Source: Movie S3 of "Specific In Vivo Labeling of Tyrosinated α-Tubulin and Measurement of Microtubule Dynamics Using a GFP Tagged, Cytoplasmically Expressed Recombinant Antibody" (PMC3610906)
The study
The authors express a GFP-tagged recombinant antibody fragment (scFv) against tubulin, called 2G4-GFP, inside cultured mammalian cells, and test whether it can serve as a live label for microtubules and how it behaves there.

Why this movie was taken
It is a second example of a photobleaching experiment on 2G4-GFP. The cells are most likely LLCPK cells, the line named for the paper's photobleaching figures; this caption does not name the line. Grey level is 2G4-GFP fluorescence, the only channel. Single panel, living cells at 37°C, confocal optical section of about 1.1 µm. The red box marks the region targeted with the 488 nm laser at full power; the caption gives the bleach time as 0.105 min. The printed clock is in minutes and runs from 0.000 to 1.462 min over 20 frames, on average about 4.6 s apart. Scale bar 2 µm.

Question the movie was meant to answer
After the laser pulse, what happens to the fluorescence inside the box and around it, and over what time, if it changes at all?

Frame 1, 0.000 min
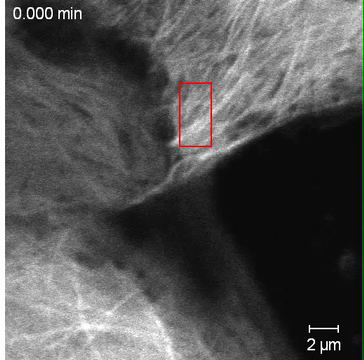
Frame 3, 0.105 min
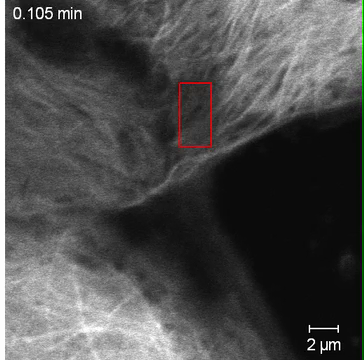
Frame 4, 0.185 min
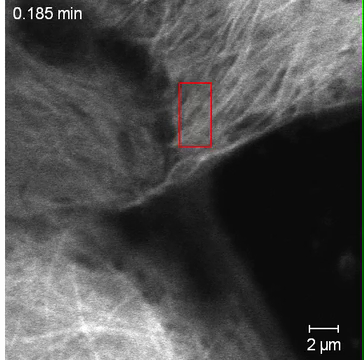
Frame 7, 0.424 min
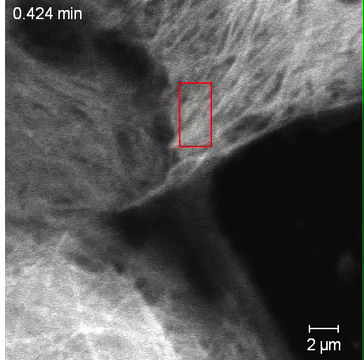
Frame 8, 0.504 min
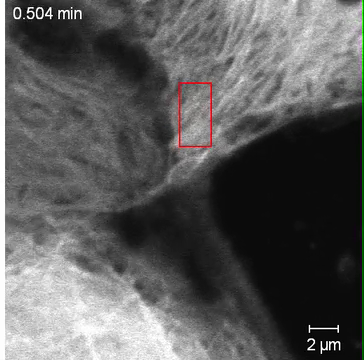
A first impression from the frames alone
Label returns along existing filaments within seconds, much faster than interphase tubulin turnover. Seen: the box loses about 70% of its signal by frame 3, is back to about two thirds of its earlier level by frame 4 (4.8 s later) and to about 84% by frame 6. Oblique streaks reappear in their old places beside the same dark gap, strengthening along their length with no advancing front. Established knowledge: interphase microtubule turnover usually takes minutes, and plus-end growth would add less than 1 µm in the first interval. Inference: 2G4-GFP binds microtubules only briefly and exchanges on standing polymer, so it could label them without being locked in. Soluble fragment supplies part of the return, and reversible GFP dark states may add to it.

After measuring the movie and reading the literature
Antibody label swaps on microtubules within seconds
In two of two bleaching movies, the glow of a fluorescent antibody fragment comes back along the same microtubules within seconds, best explained by bleached copies being replaced by fresh ones, as the source paper itself reports.

First, what cannot be tested here: there is no fixed-cell bleach, no co-bleached tubulin and no taxol movie. The cause of the recovery is therefore inferred, and the movie is one bleach event in one cell.

The observation holds. The box falls to 0.30 of its earlier signal and returns to 0.65, 0.74 and 0.80 in the next three frames, while untargeted cells stay flat. Filament contrast, measured apart from haze, rises from 0.22 to 0.56 and then about 0.70, so streaks return in their old places. Contrast lags the mean, but drift and remodelling reduce pattern match in unbleached regions too. From frame 7 all cells brighten, which inflates the later raw values.

The same fast return occurs in the other 2G4-GFP movie, 2 of 2 in total, and the one GFP-tau movie is slower with a sharper edge.

A bookkeeping test was added. As the box refills, lost signal appears farther away: beyond 3 um the deficit grows from 1.44 to 3.33 percent of the visible cell signal while the box deficit halves. Label is moving. But 15-31% of the total deficit also disappears from view in the first interval in the two 2G4-GFP movies. Flow out of view or recovery from a GFP dark state could explain that. With the same tag on tau the total hardly falls at first, which argues against a large dark-state share without excluding a small one.

Brief binding on standing polymer remains the best reading, about 85%, but mainly because the paper measured single microtubules (Fig 6). In this movie, streaks caused by organelles excluding soluble label cannot be separated from bound label. Interpretation is therefore partly supported by the movie itself.

The paper already states the finding: box half-time 8.3 s, microtubule half-time 4.5 s, tubulin 200 s, weak binding with lattice turnover. Figure 4 shows this cell and Figure 5 the sister movies. Doublecortin behaves similarly.

A side lead, that bound label exchanges in about 1.5 s, rests on ridges outside the box dimming with their surroundings (0.64 vs 0.65, against 0.92 if filaments had kept their label). Negative staining predicts the same, dark gaps dim equally, and the tau control separates in one ring only. It is kept at 20%.

Verdict: real, ordinary for a weak binder, and the paper's own conclusion.

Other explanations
1) Soluble diffusion alone, the streaks being negative staining of haze by organelles: about 10% as a full account. For: dark gaps recover in proportion with ridges, and relative contrast is roughly constant. Against: the paper's line scans on single peripheral microtubules recover. Not separable in this movie.
2) Reversible GFP dark state as main cause: about 5%. For: 15-31% of the deficit disappears from view in the first interval; GFP photoswitching on a seconds scale is documented. Against: the deficit visibly moves outward in 2 of 2 2G4-GFP movies, and with the same tag in GFP-tau the total deficit hardly drops (3.84 to 3.66). A minor part is not excluded.
3) Focus or laser drift: rejected for frames 3-6 (reference cells flat), but it does inflate the raw box values from frame 7.
4) New polymer growth: very unlikely. At 8.5 um/min (Table 1) about 0.7 um is added in 4.8 s against a box about 2.2 x 4.4 um, and the old pattern returns.

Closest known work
PMC3610906 (source, opened): same cell, claim and reasoning. Nothing is left as new in the finding except its dark-state caveat, itself known.
PMC5507856 (opened): GFP-DCX recovers nearly fully on microtubules within 20 s, far faster than GFP-tubulin; a different protein, with taxol and nocodazole tests.
PMC7659708 (passages read): compares 2G4 with A1aY1 and finds 2G4 labels microtubules in all PTM states tested; about specificity; the passages returned show no bleaching of 2G4.
PMC4169462 (passages read): GFP photoswitching as a FRAP artefact; supports the caveat.

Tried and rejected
A precise half-time: too few points at 4.8 s. Raw late frames: field-wide brightening. Fixed-position contrast after frame 7: unbleached regions decorrelate too (to about 0 by frame 16). Deficit bookkeeping at frame 7: total rises again (10.8-13.4) because the field brightens unevenly, so only frames 3-6 are used. S4 beyond 1 um: little dimming to test; its total deficit later rises to 4.67, an imperfect reference.

